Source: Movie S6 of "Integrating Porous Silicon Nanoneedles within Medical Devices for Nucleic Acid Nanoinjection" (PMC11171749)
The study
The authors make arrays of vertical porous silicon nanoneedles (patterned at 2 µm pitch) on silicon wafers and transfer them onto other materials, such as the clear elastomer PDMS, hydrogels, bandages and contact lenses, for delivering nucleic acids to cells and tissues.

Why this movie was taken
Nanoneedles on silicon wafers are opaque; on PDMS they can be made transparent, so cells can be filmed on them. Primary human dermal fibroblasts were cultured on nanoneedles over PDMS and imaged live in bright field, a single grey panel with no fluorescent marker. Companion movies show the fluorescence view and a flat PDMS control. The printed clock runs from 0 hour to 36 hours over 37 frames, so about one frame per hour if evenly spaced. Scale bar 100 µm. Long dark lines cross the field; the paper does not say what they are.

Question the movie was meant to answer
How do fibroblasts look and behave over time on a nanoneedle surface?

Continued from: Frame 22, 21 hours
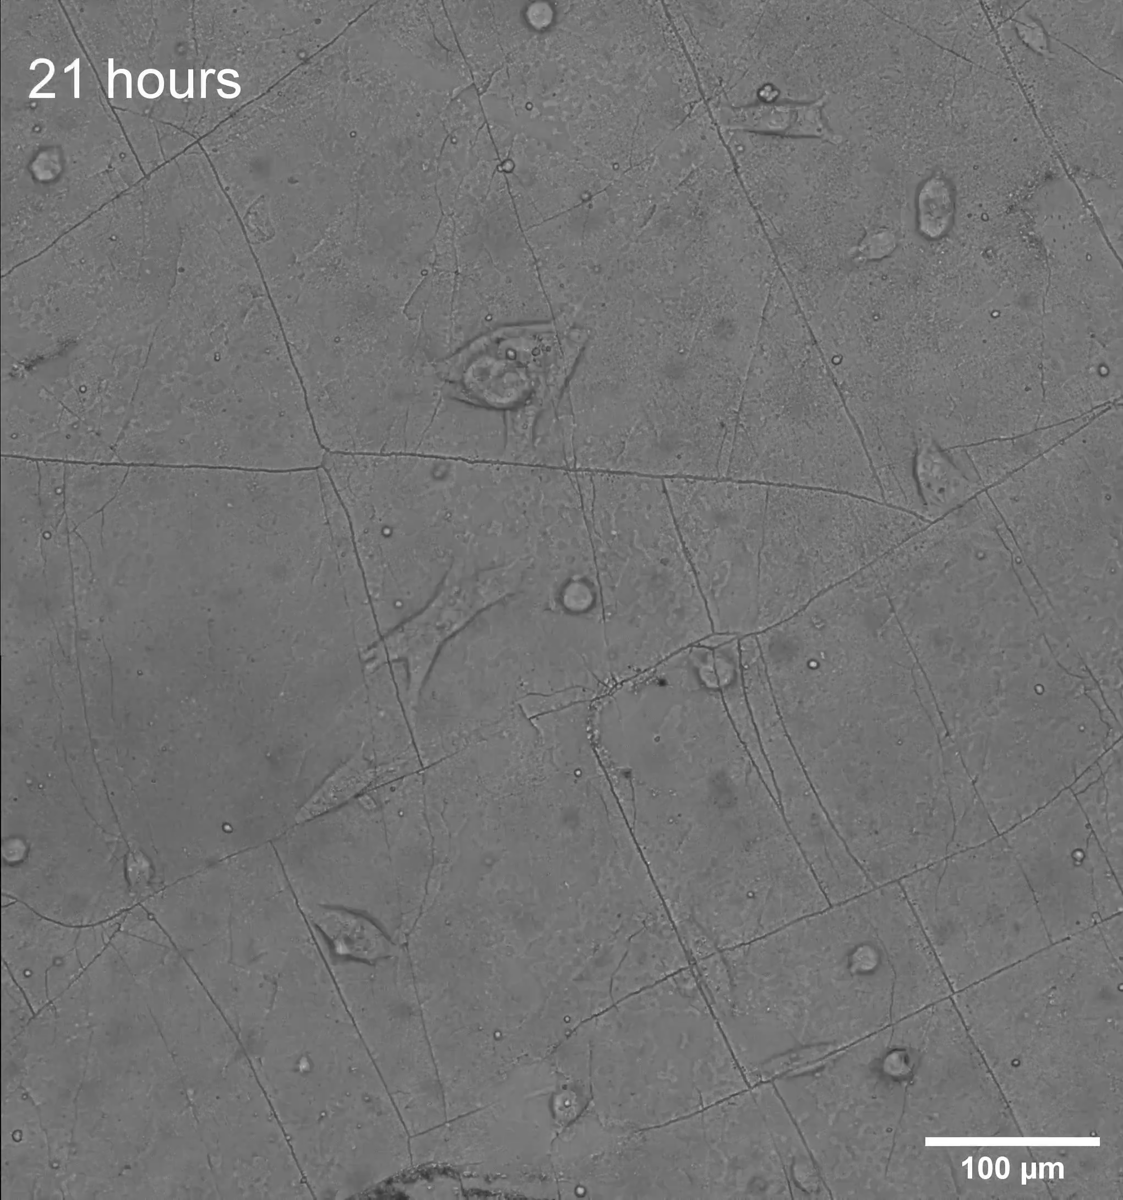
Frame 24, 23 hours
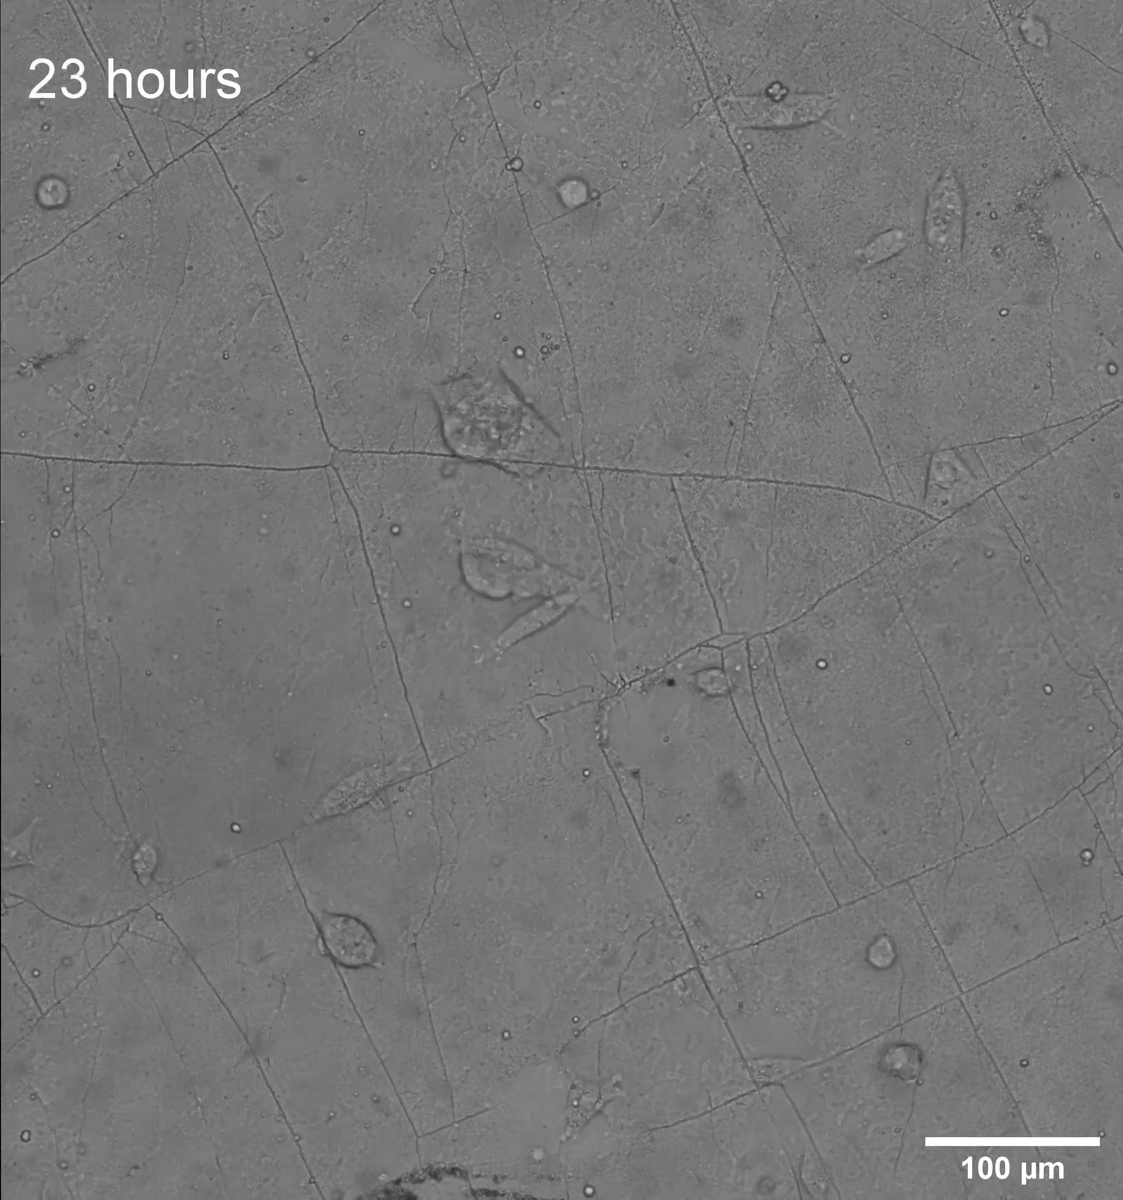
The fibroblasts swap partners of tension again: where one anchor fails, the cells recoil toward those that hold. By 22 hours the joined cells on the steep line lose their lower-left feet and spring about 35 µm to the upper right, leaving one end balled up. By 23 hours that ball flattens, so the body re-anchors within an hour. The neighbouring 20 µm sphere respreads as a single spindle, about 65 µm long, with its tip touching theirs. That makes mitosis unlikely as the reason it rounded.

The large cluster pulls in its margin by 22 hours, so the balance I inferred at 21 hours was brief. It shifts roughly 25 µm toward its former downward leg, then grips again with new pointed corners. The large upper-right oval elongates and the bottom cell branches, while the lower-left heap rounds.

A sphere near the top moves about 70 µm in one hour, then 30 µm, without visibly spreading, so it is probably rolling or drifting unanchored rather than crawling.

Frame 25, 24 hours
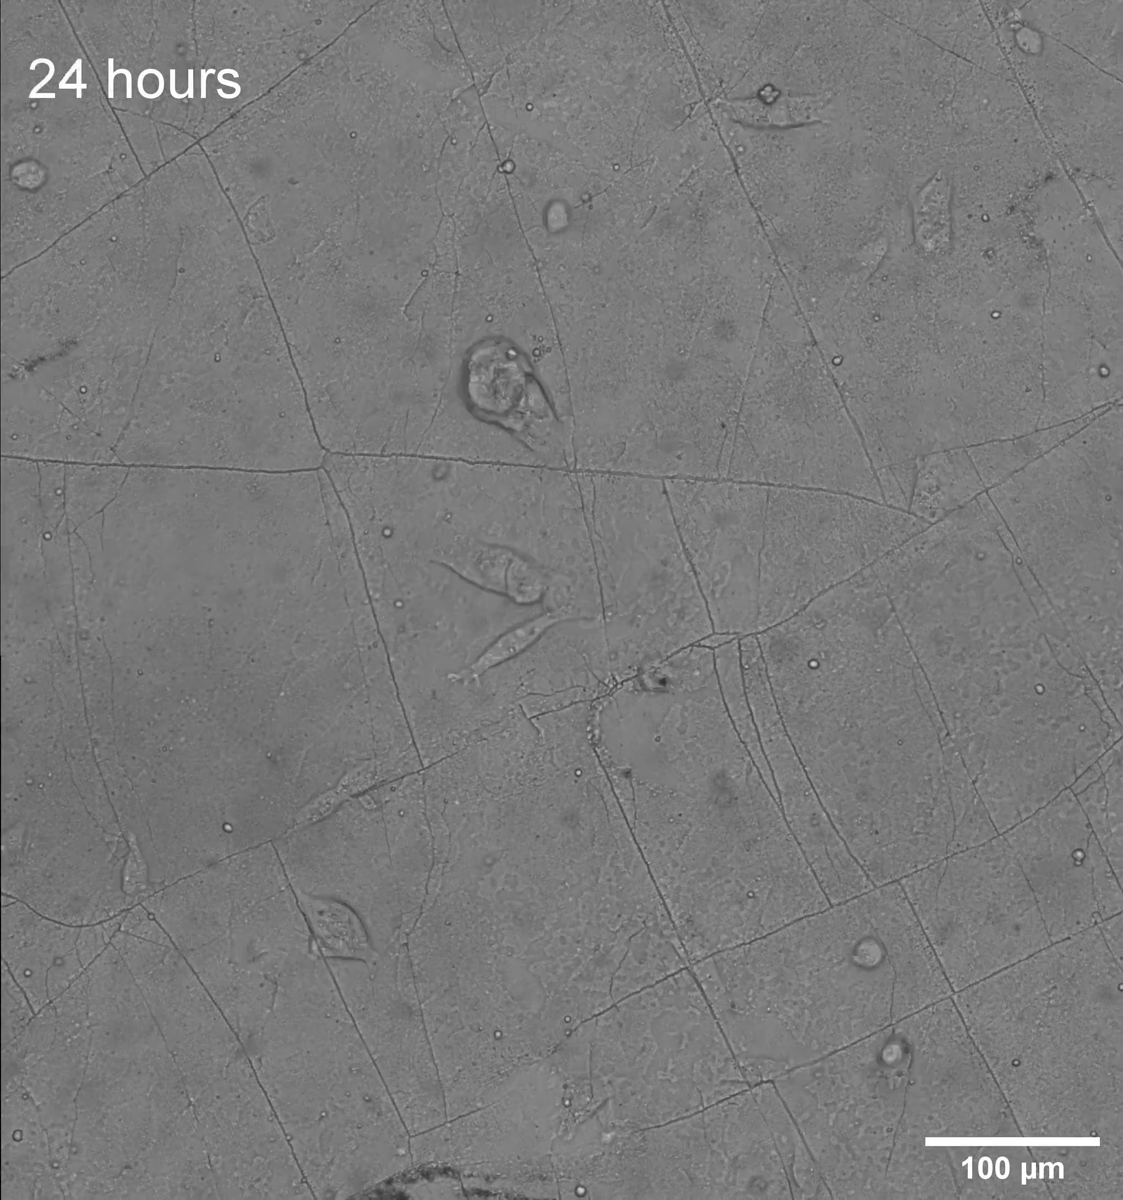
The large cluster loses another contest between grip and contraction. Its left-hand and lower anchors have let go, while two pointed feet remain toward the lower right; the body has recoiled off the line by about 25 µm to the upper right and domed up. It moves away from its lower foot, so the surviving anchors limit its recoil without setting its direction.

The joined cells below instead reverse their shape: the balled left end draws out a thin arm, and the body bunches into a blunt right end. A curved boundary now crosses them, supporting my reading of at least two cells held by contact. Their neighbour stretches to about 85 µm, gripping with a forked lower-left end and a fine opposite process.

The lower-left heap flattens into pointed corners, and the parallel-line cell has probably crawled about 30 µm left to the junction. The right-hand cell looks thinner, though focus may contribute. The small lower-right cell rounds.

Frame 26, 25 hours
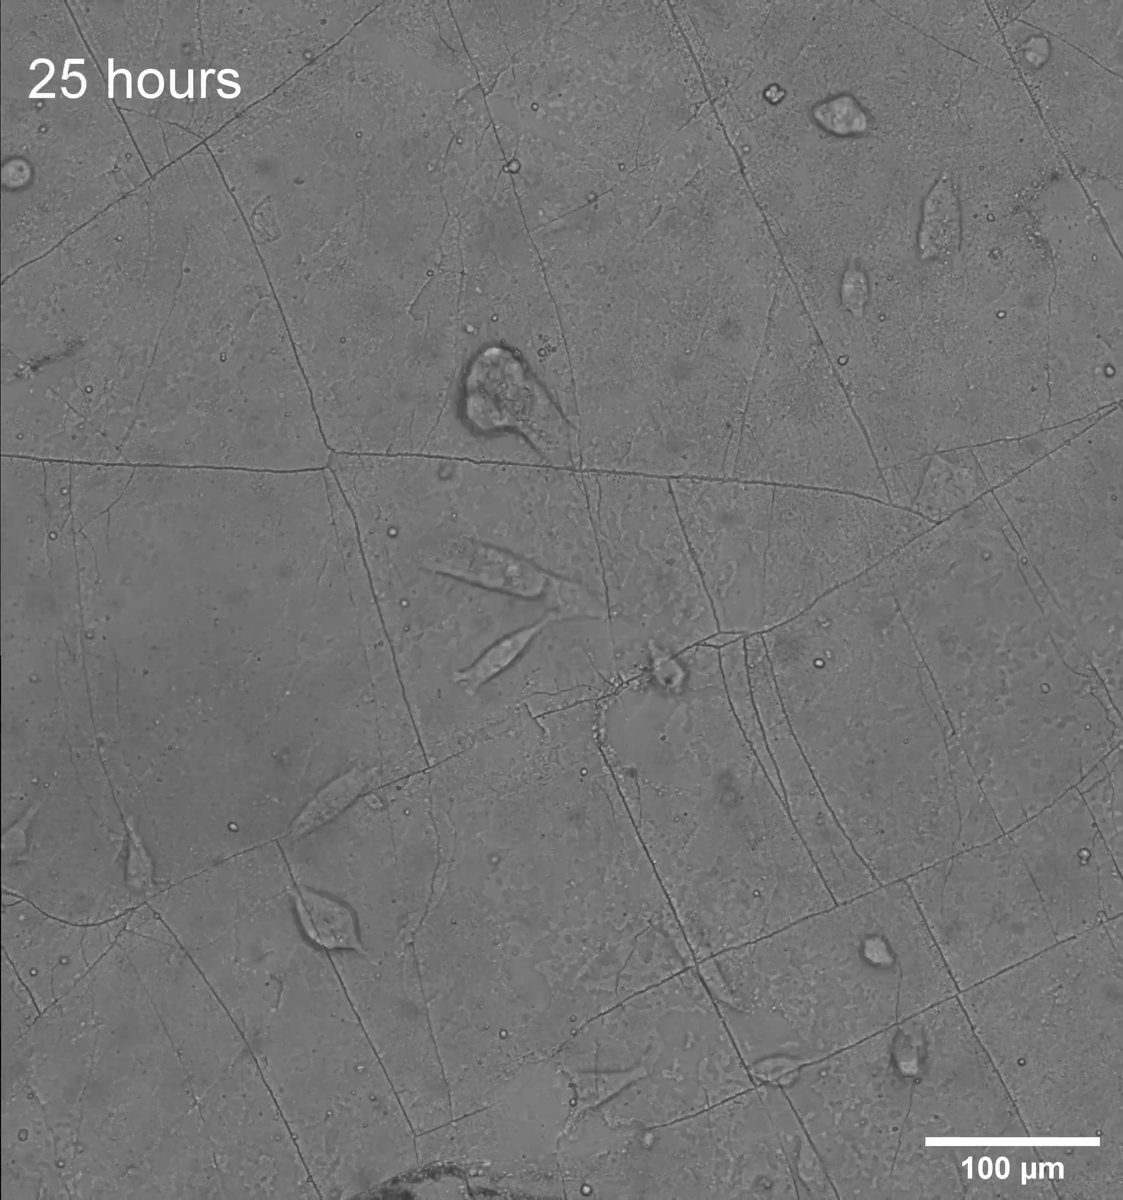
The large cluster turns its two surviving feet into a working front. The thin sheet between them has lengthened by roughly 13 µm to the line crossing, while the dome barely moves. In the companion fluorescence film of this field the sheet is a flat lobe set apart from the brighter rounded bodies of the dome, so probably one member is spreading by actin-driven protrusion while the others stay heaped. Taut sides show that myosin still pulls. Whether the mass will follow is open.

The bunched body below relaxes into a smooth form about 75 µm long, with a fine process toward the steep line. The curved boundary has vanished, but the fluorescence still separates a brighter rounded body from a dimmer flat lobe at its right end, so two cells remain the better reading. Its neighbour shortens and thickens, keeping a thin thread.

Elsewhere, the flat upper-right spindle loses its left anchor and recoils about 35 µm into a compact, pointed body. Both lower-right spheres turn angular, one with flat ends, so their rounding was reversible. The rounded cell near the top is gone from its spot; it may have drifted off or flattened beyond visibility.

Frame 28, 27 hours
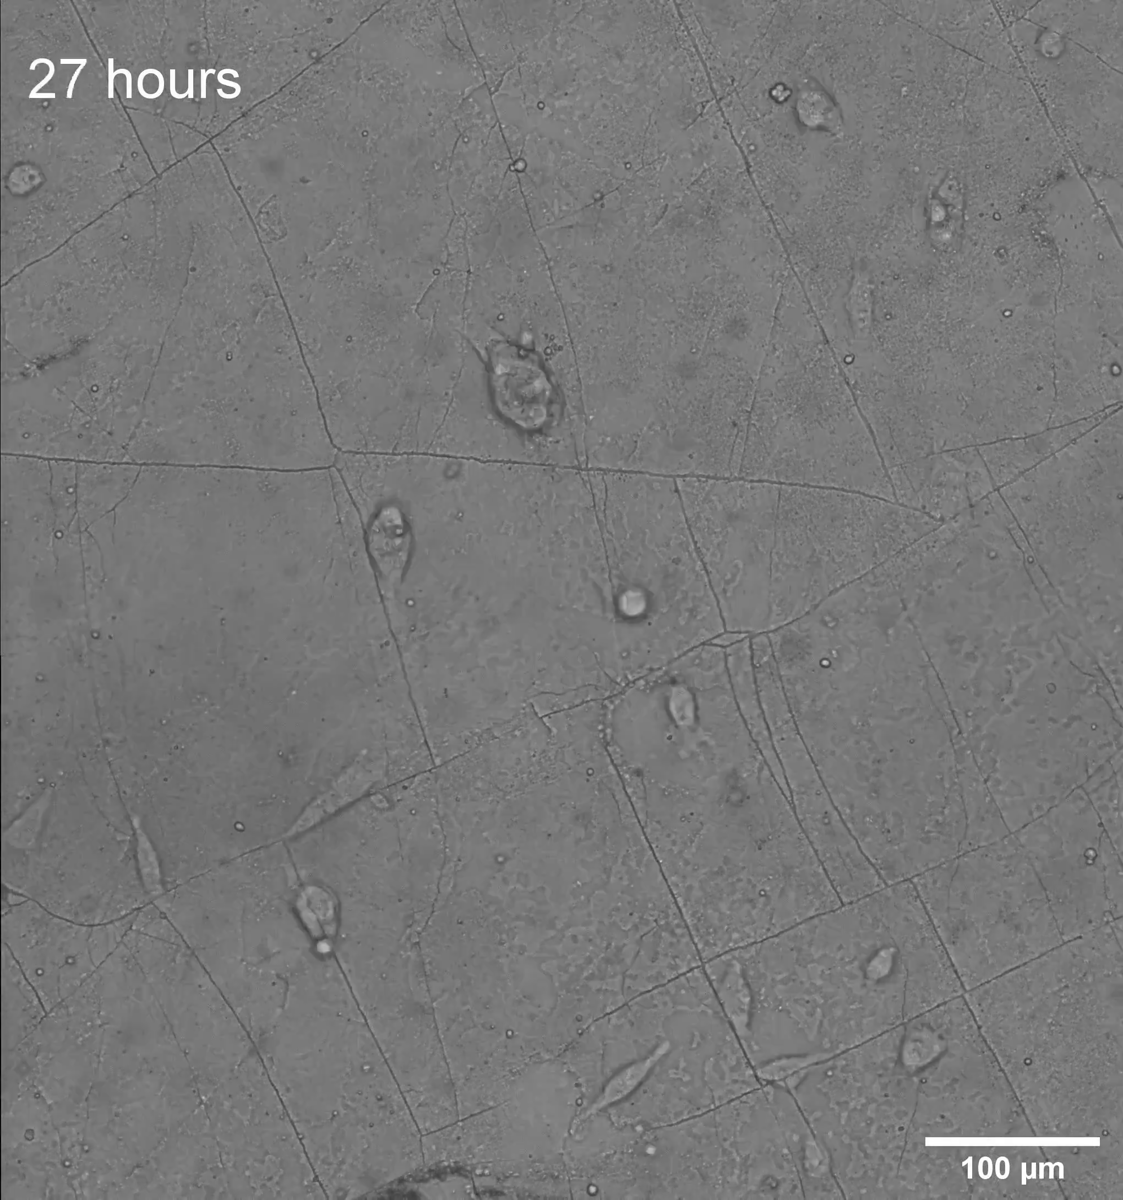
The joined fibroblasts in mid-field separate as their anchors fail in turn. By 26 hours the smaller spindle loses its forked end and recoils into a sphere about 18 µm wide, touching the larger body, which is stretched to about 100 µm. By 27 hours the bulk of the larger body springs left onto the steep line, shortening to about 50 µm with a trailing tail. The companion fluorescence shows its dim right-hand lobe left behind as a thin, flat cell beside the sphere, so the larger body held at least two cells and probably broke at their contact. The sphere ends about 45 µm to the right, still unspread, so it may have been tugged or drifted.

The large cluster's dome moves only some 10–15 µm, keeping a thin upper-left process. Its lower-right sheet has faded from bright field, but the fluorescence shows it still reaching the line crossing: the front has thinned and held, not withdrawn.

A flat lower-right cell becomes a sphere at 26 hours, then a spindle again at 27, and the bottom branched cell polarises to about 70 µm. The lower-left heap compacts, with a small bright bleb or fragment at its tip. The right-hand body, in fluorescence a bright cell lying on a dimmer one since the start, opens into two flat neighbours. A rounded body now sits on the granular upper-right cell, whose labelled outline keeps its size; whether that is stress or a second cell is unclear.

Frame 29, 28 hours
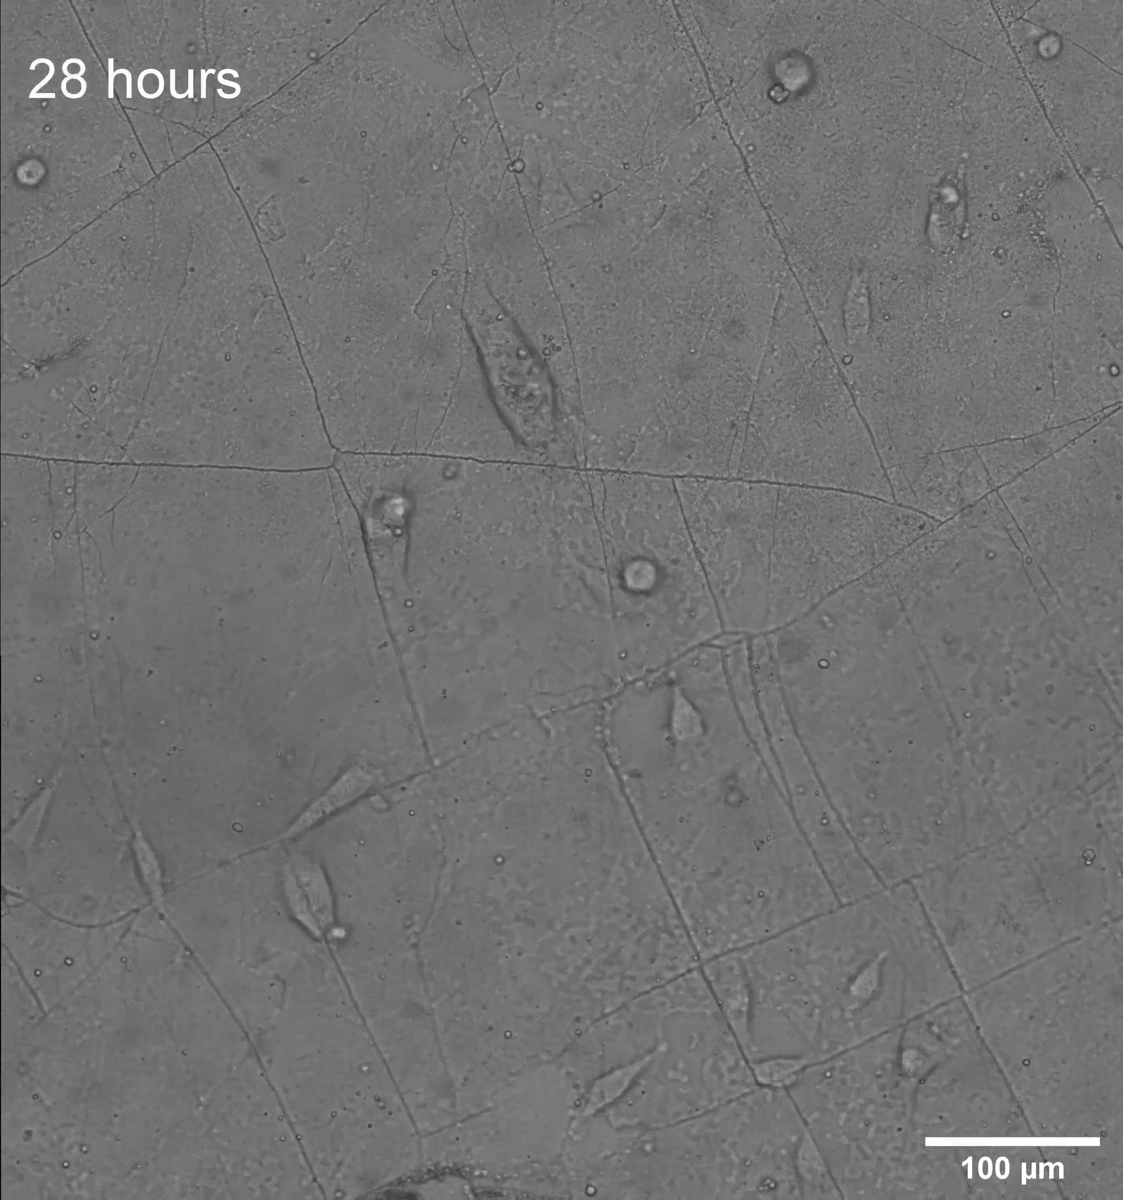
The large cluster flattens its heap, its strongest stretch in several hours. From a mass about 60 µm long in bright field it becomes a spindle roughly 100 µm long, extending along its surviving upper-left process, while its middle hardly moves. In the companion fluorescence its lower-right sheet has held its place at the line crossing since 25 hours, so what is new is that the heaped members flatten too. Probably grip at both ends lets myosin tension pull the mass flat between two anchors. The bright-field outline is smooth, but the fluorescence still shows separate bright bodies inside it, so this is a cluster rather than one large fibroblast.

The body on the steep line does the reverse, balling its bulk at the upper end above a thin skirt with taut side edges, as if its lower part still holds. Its former partner shifts about 15 µm and remains an unspread sphere.

The lower-left heap flattens, its bright bleb or fragment persisting alongside. Two cells that had long been compact now spread: the former parallel-line cell becomes a tapered form about 55 µm long, and the bright-field core at lower right gains a thin triangular margin. The large upper-right cell instead rounds, so grip remains a cell-by-cell contest.

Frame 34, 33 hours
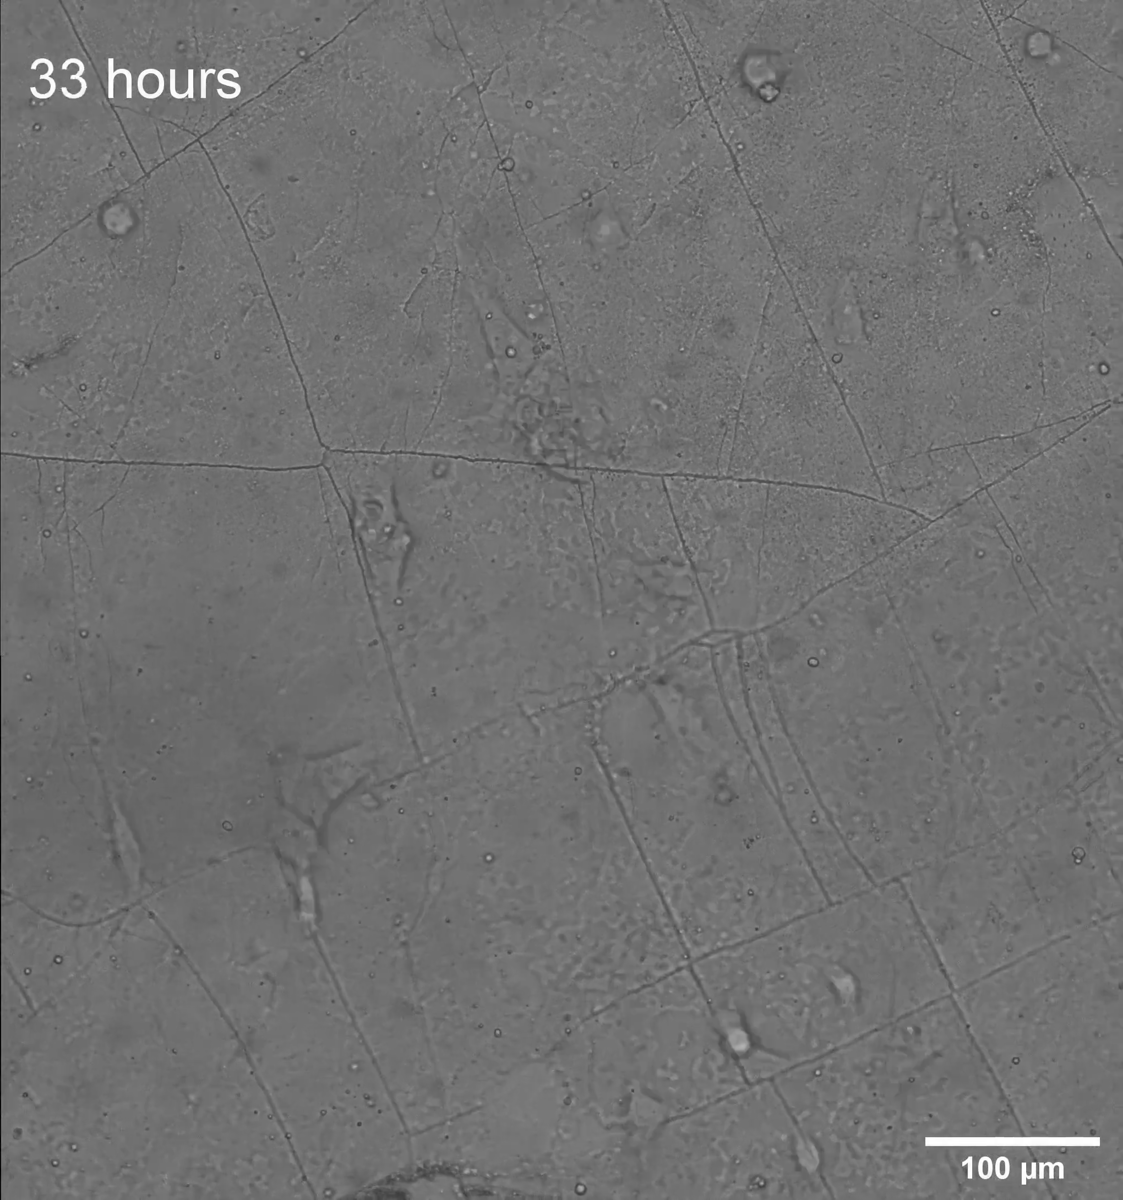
The large cluster at last wins its contest with the surface: its heaped cells spread outward into broad, thin sheets. In the companion fluorescence film its labelled area nearly doubles, from about 3,800 to 7,100 µm² between 28 and 33 hours, with arms reaching roughly 180 µm tip to tip along the line, while its centre shifts only about 30 µm. That is spreading in several directions more than migration behind one front, probably as new adhesions hold against myosin. Bright field shows it only as a granular bulk on the line, because the sheets are thin and the focus is softer. The long upper-left tail carries almost none of the label that fills the rest, so it is probably another cell lying along the group.

Other cells spread and hold. The former partner, a sphere since 26 hours, flattens between 29 and 30 hours, so it was alive. The former parallel-line cell reaches about 90 µm by 31 hours, and the lower-right cell about 70 µm. The lower-left heap and the spindle above meet by 29 hours and look like one thin sheet with a bulb-tipped leg, though their labels remain distinguishable. The steep-line body balls up at 29 hours, then regains taut, inward-curving edges.

Reversals persist: one lower-right cell rounds at 32 hours, partly respreading by 33, while a spindle newly visible near the top at 29 hours rounds by 32.

